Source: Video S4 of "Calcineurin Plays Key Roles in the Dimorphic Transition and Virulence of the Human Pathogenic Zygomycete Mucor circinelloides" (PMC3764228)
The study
The authors use drugs and gene disruption to test what calcineurin, a calcium-dependent protein phosphatase, does in the growth, cell shape and virulence of Mucor circinelloides, a fungus that can grow as hyphae or as yeast.

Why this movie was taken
It is the wild-type reference for a time-lapse comparison with mutants lacking cnaA, one of three genes for the calcineurin catalytic subunit; the mutant is in a separate movie. Wild-type spores were placed on YPD agar and filmed on a Zeiss Axio Observer Z1 microscope. No drug is mentioned for this movie, and the exact wild-type strain is not stated. Single greyscale panel, with no fluorescent marker described. One image was taken every 30 s and played at 30 frames per second (900× real speed). No clock or scale bar is visible in the first and last frames, and the time from inoculation to the first frame is not given.

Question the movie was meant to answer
How do wild-type spores, and whatever grows from them, change in shape, size and direction of growth over time?

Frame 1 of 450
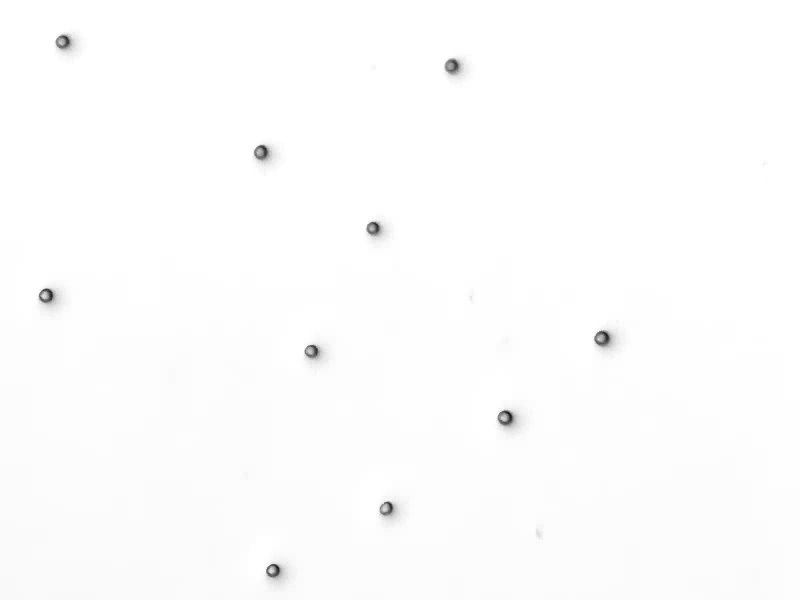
Ten wild-type *Mucor* sporangiospores, the fungus's asexual spores, sit well apart on rich agar, and none has yet committed visibly to a direction of growth. Each is a single, smooth, nearly round cell with a dark refractile rim and no bud or germ tube, so any wall growth so far has left no polarised outgrowth. They differ slightly in apparent size, but one frame cannot say whether they are still dormant or already swelling.

In *Mucor* generally, nutrients wake the spore: it takes up water, restarts metabolism and adds wall all around, growing as a sphere. With enough oxygen it then selects a site, and actin and secretory vesicles deliver membrane and chitin- and chitosan-making enzymes there, pushing out a germ tube. This becomes a branching hypha with few septa, its many nuclei sharing cytoplasm. Low oxygen with high CO2 instead favours budding yeast.

Calcineurin, a catalytic A subunit paired with a regulatory B subunit, is switched on by calcium-calmodulin and could link calcium signals to this change in growth. Here all three catalytic genes are presumably intact, so the movie sets the normal spore size, timing and growth direction against which loss of cnaA can be judged.

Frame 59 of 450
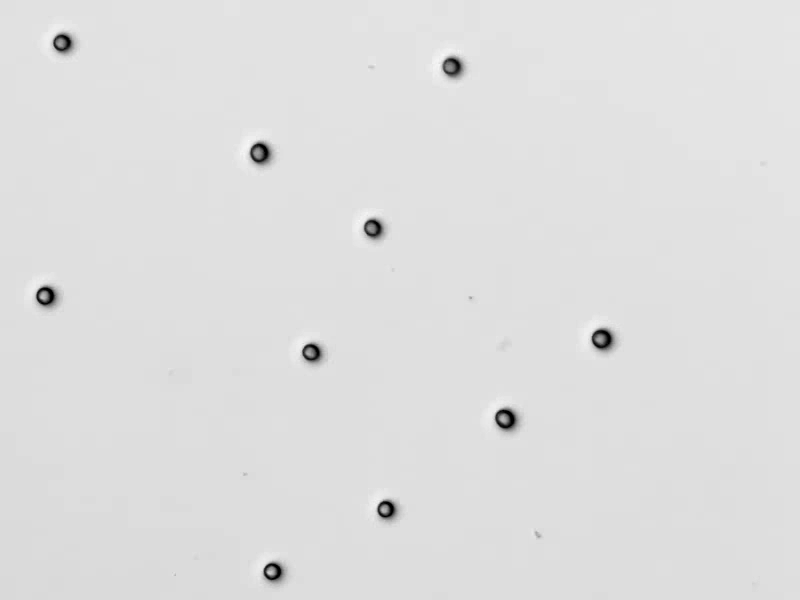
The spores are awake and swelling: over about 29 minutes all ten enlarge in place, each gaining very roughly 30% in diameter, and none puts out a germ tube or bud. The increase is gradual and continues after the rims sharpen early on, so a change in focus may exaggerate it but probably does not explain it. The spores remain nearly round, with at most a hint of ovalness in one of the largest, so expansion is still spread around the whole surface.

Swelling this slow and steady fits growth better than a brief osmotic jump. Water uptake driven by turgor probably stretches a wall that is being loosened and rebuilt all around, as in other germinating Mucorales spores, while the cell makes new cytoplasm. The two largest, neighbours on one side of the group, were already nearly a tenth wider at the start and gain only slightly more than most, so their lead comes mainly from spore size rather than from waking sooner.

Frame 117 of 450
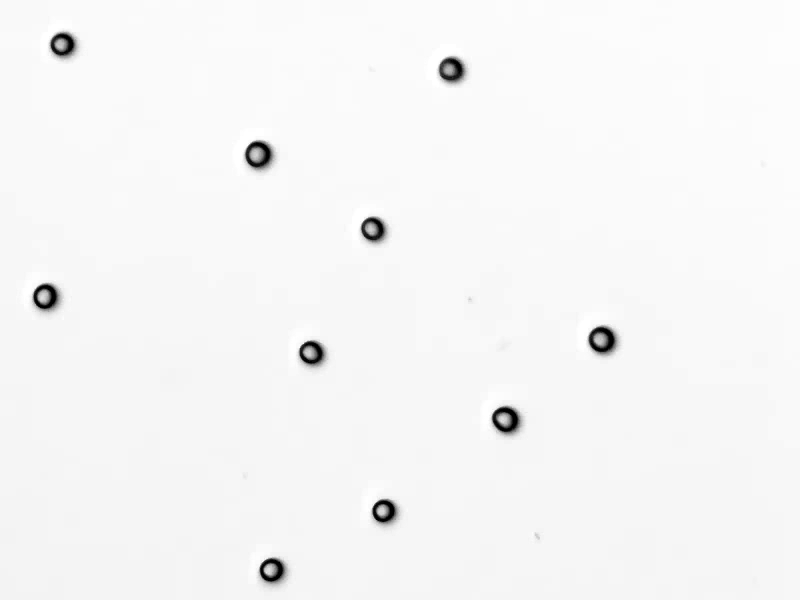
All ten spores are still growing isotropically, with no switch to polarised growth: over another 29 minutes or so each gains about a third in diameter at a fairly even pace, slightly more than in the previous half hour, and none shows a germ tube or bud. For a near-sphere, that means volume more than doubles. The ring of the wall widens along with the outer edge, which supports real expansion over a thickening rim or a focus change.

To keep enlarging like this without visibly thinning or bursting, the spores are probably inserting new chitin- and chitosan-containing wall over the whole surface while turgor stretches it, and building cytoplasm for later tip growth. Smaller spores swell at much the same relative rate but remain behind, so the size spread persists.

The hint of ovalness in one of the two large neighbours holds steady. It could be an early bias in wall expansion, or simply the spore's original ellipsoidal shape magnified by swelling; it does not yet mark a germination site.

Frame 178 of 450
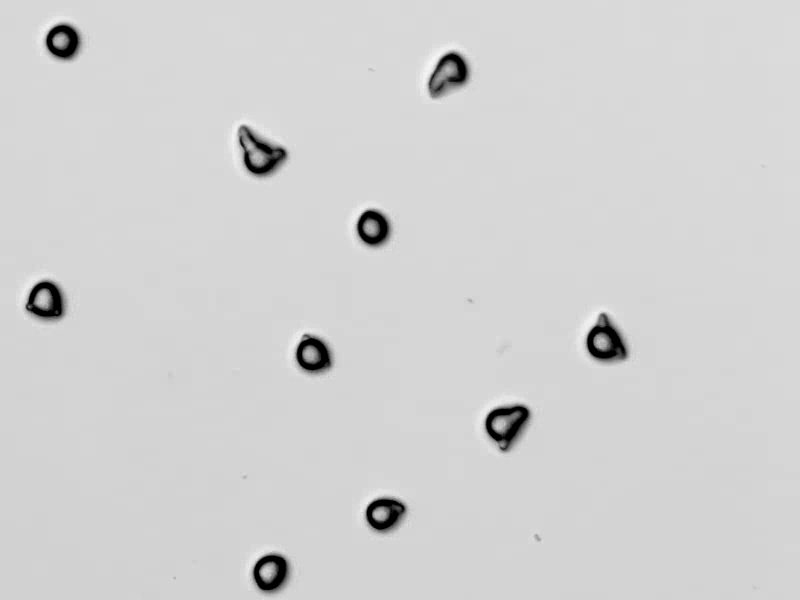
The spores are switching from isotropic swelling to polarised growth: by the end of these 30 minutes seven of the ten carry outgrowths. Two spores bulge first, about 11 to 13 minutes in, and the rest follow one by one. The longest tubes reach about half a spore diameter and join the mother cell without a constricted neck, so they read as germ tubes rather than yeast buds, though the shortest bulges could still be either. Probably actin and vesicle traffic now concentrate wall synthesis at a patch of cortex, while turgor pushes the softened wall out there.

Five spores, including both large neighbours, bear two outgrowths well apart and often unequal, so one site does not immediately suppress another. The largest spores are among the first four to polarise, and in other work small *Mucor* spores swell to about the size of large ones before germinating (PMC3116813). A fixed size threshold is not enough, however: one pioneer is of ordinary size, one of the smallest spores precedes larger ones, and late spores polarise at a wider diameter than the pioneers did. The three without a clear outgrowth have swelled by over a third.

The oval spore's outgrowths do not follow its earlier long axis, so that ovalness probably did not mark a germination site.

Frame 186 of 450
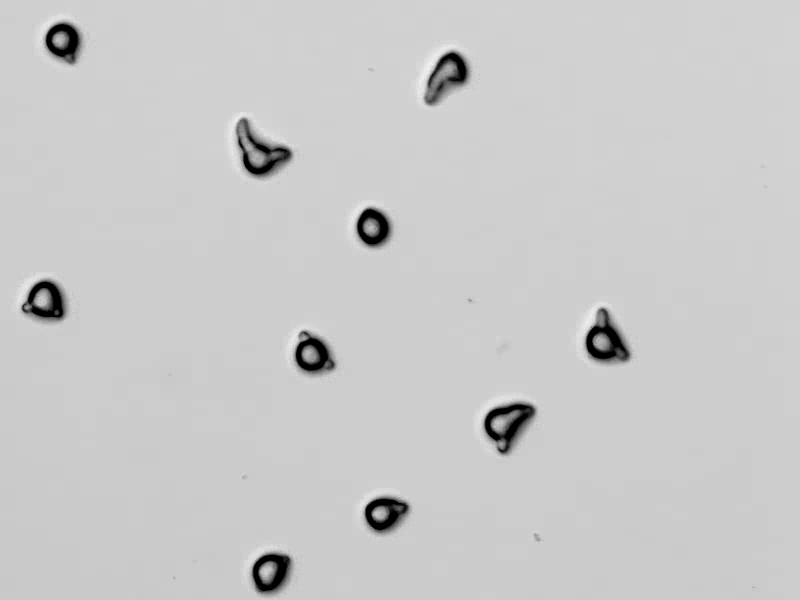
Polarised growth is spreading to the later spores and gathering pace in the early ones. In these four minutes the small spore at one edge of the group, still round at the start, pushes out a first narrow point, and the spore at the far end sharpens one corner into a probable outgrowth. That leaves only the central spore plainly round, so the laggards were delayed rather than unable to polarise.

The leading germ tubes lengthen by roughly a fifth to a quarter of a spore diameter without widening much, while the mother cells barely change. This fits growth focused at the tip, probably fed by vesicles carrying membrane and wall enzymes, with the spore body now supplying cytoplasm.

Five spores now clearly bear two outgrowths, and both generally extend together, so paired sites share resources rather than one shutting the other down, at least so far. The shortest stubs still cannot be separated from buds by shape alone.

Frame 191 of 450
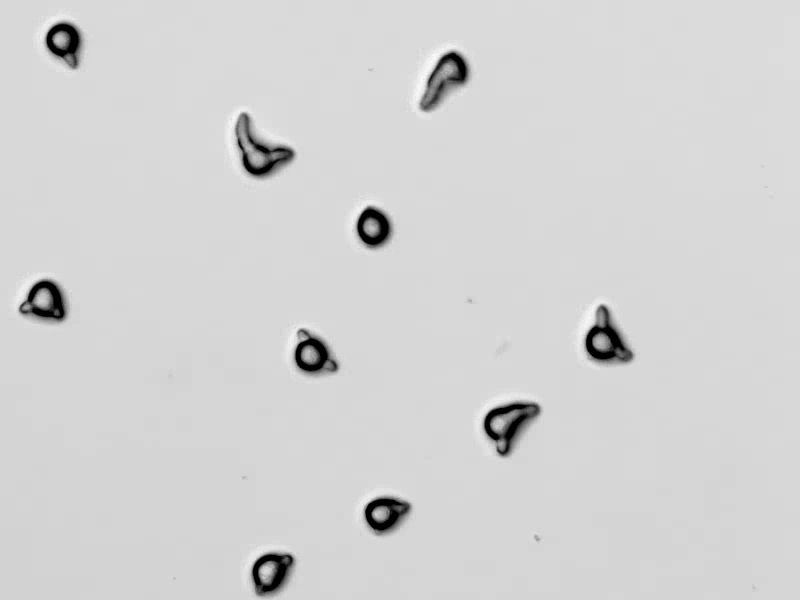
The germ tubes keep extending from sites already chosen, and polarity is still settling in the slower spores. Over these 2.5 minutes most visible tips gain roughly a tenth to a fifth of a spore diameter, steadily and without widening, while the mother cells hold their size. This suggests that new wall and membrane are still going mainly to the tips.

The late small spore's point has lengthened into a narrow projection. The spore at the far end now has a clearer outgrowth, and its opposite end shows a second small point, a probable second site. The central spore remains without an outgrowth; a faint corner on its rim is too slight to call.

The longest single tube gains most, perhaps a quarter of a diameter, which could mean that one tip receives all of its cell's supply. However, another spore with one visible tube extends more slowly, so tip number alone does not set the rate; maturity probably matters too.

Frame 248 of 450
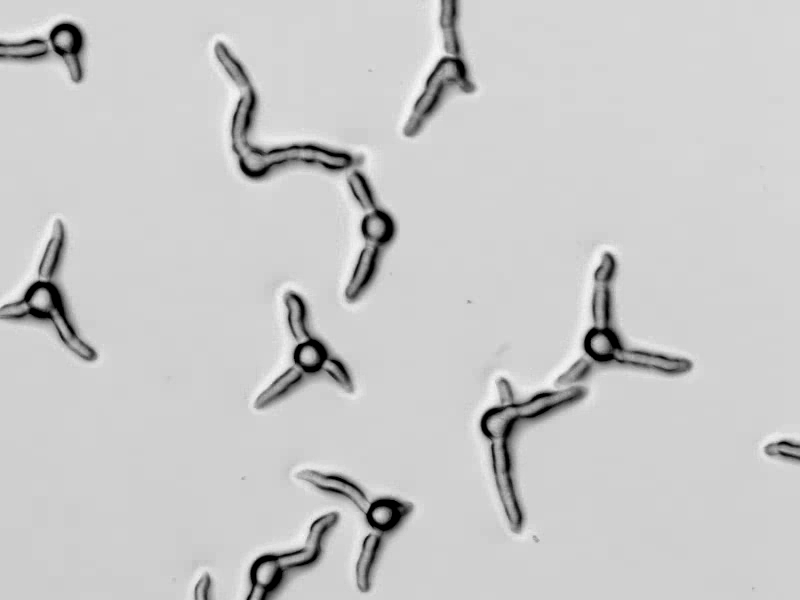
All ten spores have now germinated, and most are opening further growth sites, so each is becoming a multi-tipped hyphal germling. The central laggard skips the one-tube stage: within five minutes it shows two nearly opposite points, both now tubes over a spore diameter long. At least five others gain a third outgrowth, usually in a gap between existing ones. Most early stubs have elongated into tubes without neck constrictions, which settles the earlier doubt in favour of hyphae over yeast.

Tips within a cell are not equal. On one large spore the shorter tube gains over two diameters and overtakes its sibling. The former single-tube spore's first tip nearly stalls once a second emerges and races ahead, and one spore's first stub barely extends while two newer tubes grow. Tips probably compete for vesicles and cytoplasm, though growth out of focus could hide some length. Mother cells hold their size.

Several tubes bend, suggesting that the growth zone shifts at the tip. Two pairs of neighbouring germlings come close, with no visible fusion.

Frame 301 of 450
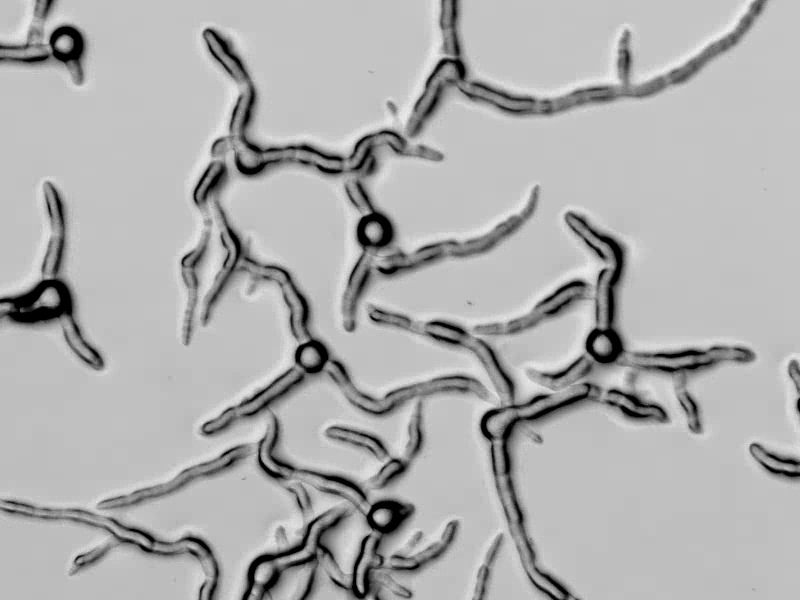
The germlings are becoming young, branching mycelia: over about 26 minutes fresh tips do most of the growing while many first tubes slow or stop. On the germling near the top edge, a short third stub becomes a hypha at least ten spore diameters long, speeding up from under one to about two diameters per 4.5 minutes before its tip leaves view. It also puts out a nearly perpendicular side branch well behind that tip, while its older visible sibling tube stays put. The former laggard sprouts a tube near the base of an older one, which then nearly stalls.

This pattern supports competition among tips, with new sites drawing vesicles and cytoplasm from the whole connected cell. Acceleration probably reflects a longer hypha supplying its tip from more cytoplasm. Lateral branches now arise on most germlings, multiplying the tips that explore the agar, while mother cells barely enlarge.

Tips also change course near other hyphae. The tube growing toward the former laggard turns sharply aside within two minutes of reaching that cell's tube, then curves again around the end of the top-edge germling's stalled tube. The growth zone may be deflected by the obstacle or respond to something the neighbour releases. Elsewhere hyphae meet or cross; fusion is not shown.

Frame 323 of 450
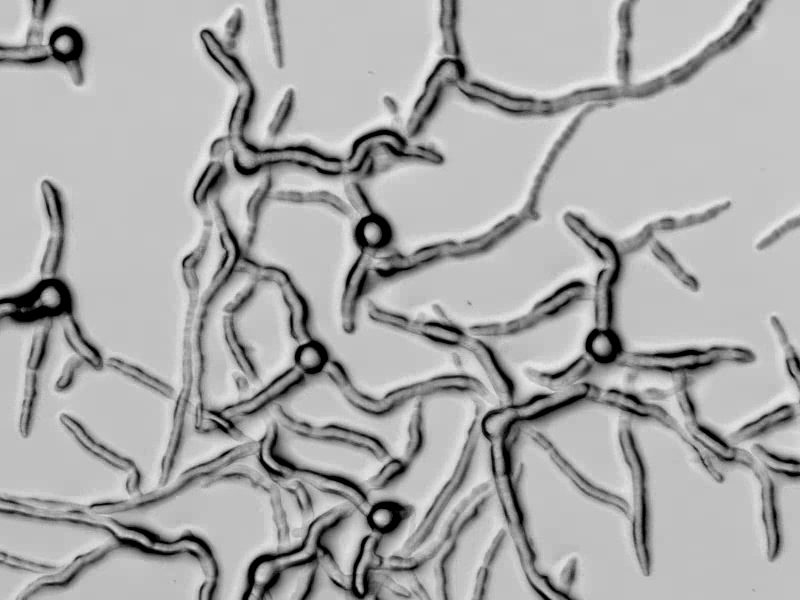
The germlings are filling the space between them by branching from established hyphae, while many older tips stay still. On the hypha of the lower-central germling that runs toward its neighbour, a side stub emerges within two minutes and extends to over four spore diameters by the end of these 11 minutes, at a fairly steady 0.4 diameter per minute or slightly more. The neighbouring germling sprouts near a bend in its upper tube while the old tip beyond it does not move, and that new branch itself branches before the interval ends.

This strengthens the view that growth is being redirected rather than exhausted: arrested tips probably leave cytoplasm and vesicles available to fresh lateral sites. Arrest is not universal, since the central germling's long tube continues, thinner, to the hypha near the top edge.

Two tips bend as they arrive at another hypha. The central germling's tip swings round to run alongside the top-edge hypha, and one lateral turns to follow the straight branch beside it. Following the older wall suggests steering by contact, though the cause is not shown; neither tip visibly fuses. Mother cells keep their size.

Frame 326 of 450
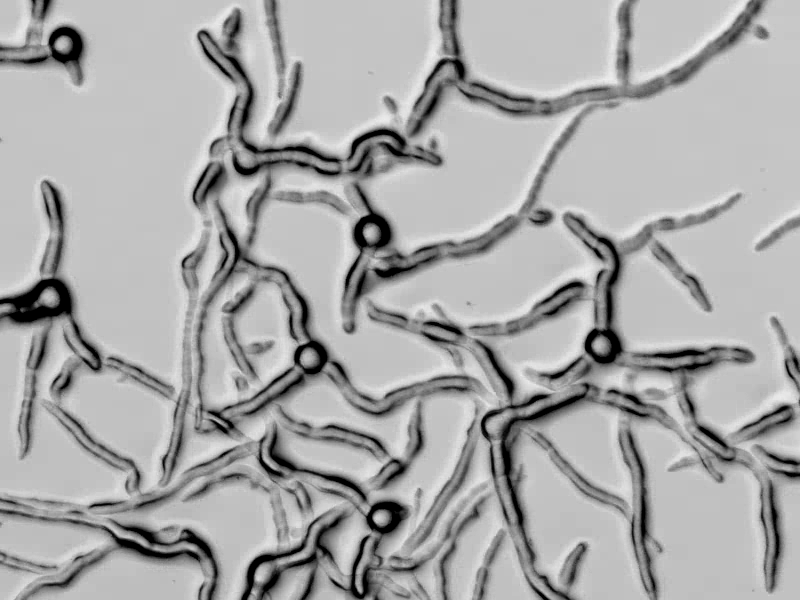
Branching is nearly simultaneous across the young mycelia, with new lateral sites appearing on several hyphae within these 90 seconds while established tips keep growing. Inside the loop of the lower-left germling's hyphae, a side point goes from a faint shadow to a pointed branch over half a spore diameter long. On the central germling's long tube, the slight bump at the bend swells into a blunt knob, and other stubs arise on the long upper hypha and among the crowded right-hand hyphae.

Leading tips gain roughly 0.6 to 0.9 spore diameter, close to or a little above the earlier rate, whereas several old tips do not move. One downward branch advances while a small bump forms just behind its tip, so lateral branching does not require the parent tip to arrest, which qualifies the earlier redirection idea. Cytoplasm and vesicle supply are probably ample enough to serve both. The blunt knob is probably an early branch, partly foreshortened by growth out of focus.

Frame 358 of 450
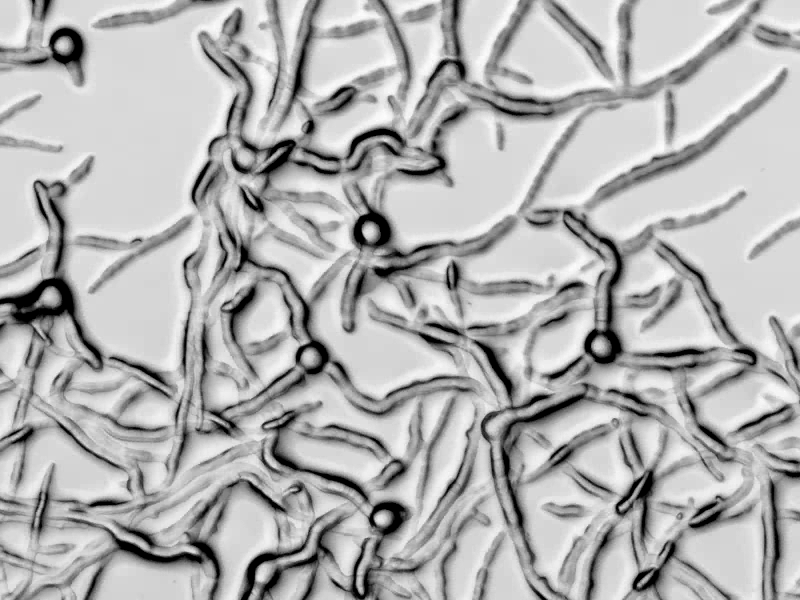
The young mycelia are thickening into a three-dimensional network, with most new length coming from fresh tips rather than the original tubes. Over these 16 minutes the central germling opens new sites near its spore: a branch appears beneath its long tube and runs nearly four spore diameters within eight minutes. Its old downward tube stays arrested, and mother cells hold their size.

Several hyphae appear first as isolated segments, so they probably grew into focus from another depth. One beyond the right germling's upper tip lengthens from about two to nearly seven diameters in eight to nine minutes. It may continue the blunt knob, which had reached that tip within 2.5 minutes, or be a new outgrowth there. Either way, overlap does not show fusion. Dark, spindle-like profiles probably mark hyphae tilted through focus or at the agar surface.

The left germling's long-static upper tube finally branches just behind its tip. The tip itself does not move, so the tube restarts growth at a new site rather than at the old one, presumably still supplied through shared cytoplasm.

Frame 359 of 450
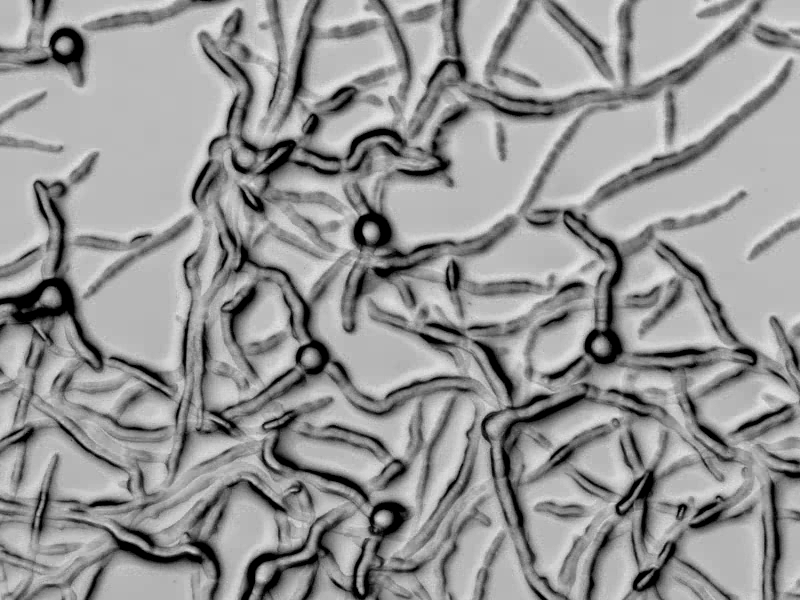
The mycelia keep extending at selected tips. In these 30 seconds, the tip of the long hypha running up to the right from the right germling, the hypha approaching the spore near the top left corner, and several others each gain roughly a quarter to a third of a spore diameter. That matches the earlier pace of about half a diameter per minute, so neither crowding nor nutrient loss is visibly slowing them. The uniform darkening between frames is an illumination change, not wall thickening.

Growth remains confined to the ends: mother cells, bends and older hyphal segments hold their size and position, as do the central germling's downward tube and other arrested tips. Vesicle delivery is therefore probably still focused on the active apices. The segment beyond the left germling's recently branched upper tube also lengthens slightly, consistent with continued growth of that branch, although the connection is out of focus. A short, dark profile beside a hypha to its right elongates too, probably a young branch or a hypha entering focus.

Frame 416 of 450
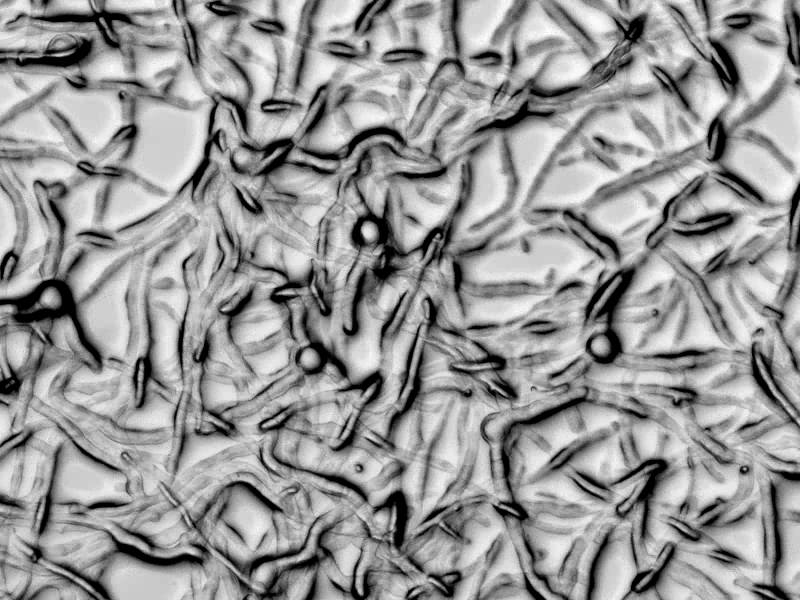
The mycelia keep subdividing the remaining open agar, and growth is increasingly stacked in layers. Over these 28 minutes new hyphae appear in almost every gap, many as short, dark spindles lying across older ones, and clear agar shrinks from roughly 30% of the view to well under 10%. The right germling shows how: a dark hypha surfaces beside its spore, crosses the static upper tube and advances roughly 3.5 spore diameters in five minutes, then nearly two more as a side profile, probably a branch, appears. That matches or slightly exceeds the earlier pace, so crowding has not slowed this tip. Across the field, though, visible new growth holds steady until the last six minutes or so and then drops by about a third, partly because overlaps hide it.

These spindles are probably stretches where hyphae reach the agar surface or rise above it. The upper-left spore and several old tubes lose their crisp outlines where newcomers cross, which overlap or a changed surface film explains better than collapse. The other visible mother cells keep their size, and the central germling's downward tube stays arrested, so new length still comes from tips, presumably fed by shared cytoplasm. Growth remains hyphal, with no visible yeast budding; the many crossings do not show fusion.

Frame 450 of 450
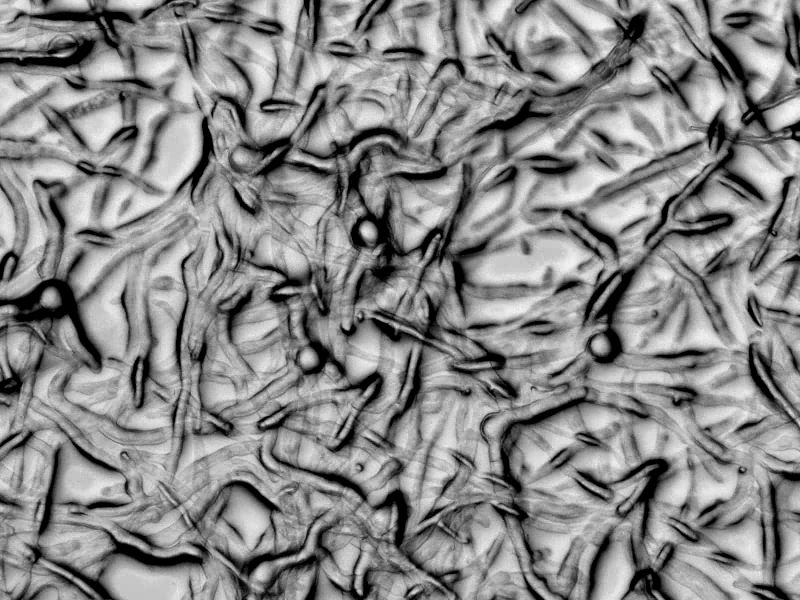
Visible growth of the wild-type mycelium slows as its last gaps close, and more of what remains lies over older hyphae. Over these 17 minutes new hyphal area appears at half, then about a quarter, of the pace held through most of the previous interval. One narrow hypha appears across the crowded tangle below the central spore within three minutes, then gains less than half a spore diameter. Near the right edge, another advances a little over one diameter in three minutes, then stops, and a hypha in one of the larger gaps halts with open agar still beside it. So tips themselves are probably arresting, although overlap and growth out of focus hide some length; crowding or local nutrient loss could be the cause.

A few tips stay active: around the right germling's upper hypha, thin profiles cross over older ones one after another, and a fine tip passes the dark spindle only in the last few minutes. Some sudden appearances are probably hyphae surfacing, so their apparent speed need not be tip speed. The distinguishable mother cells keep their size, and the central germling's downward tube stays arrested though newcomers overlie it.

Overall, wild-type spores swell in place, form several germ tubes, then branch into a layered hyphal network, with no visible yeast budding. One movie without the mutant cannot show which steps need *cnaA*.

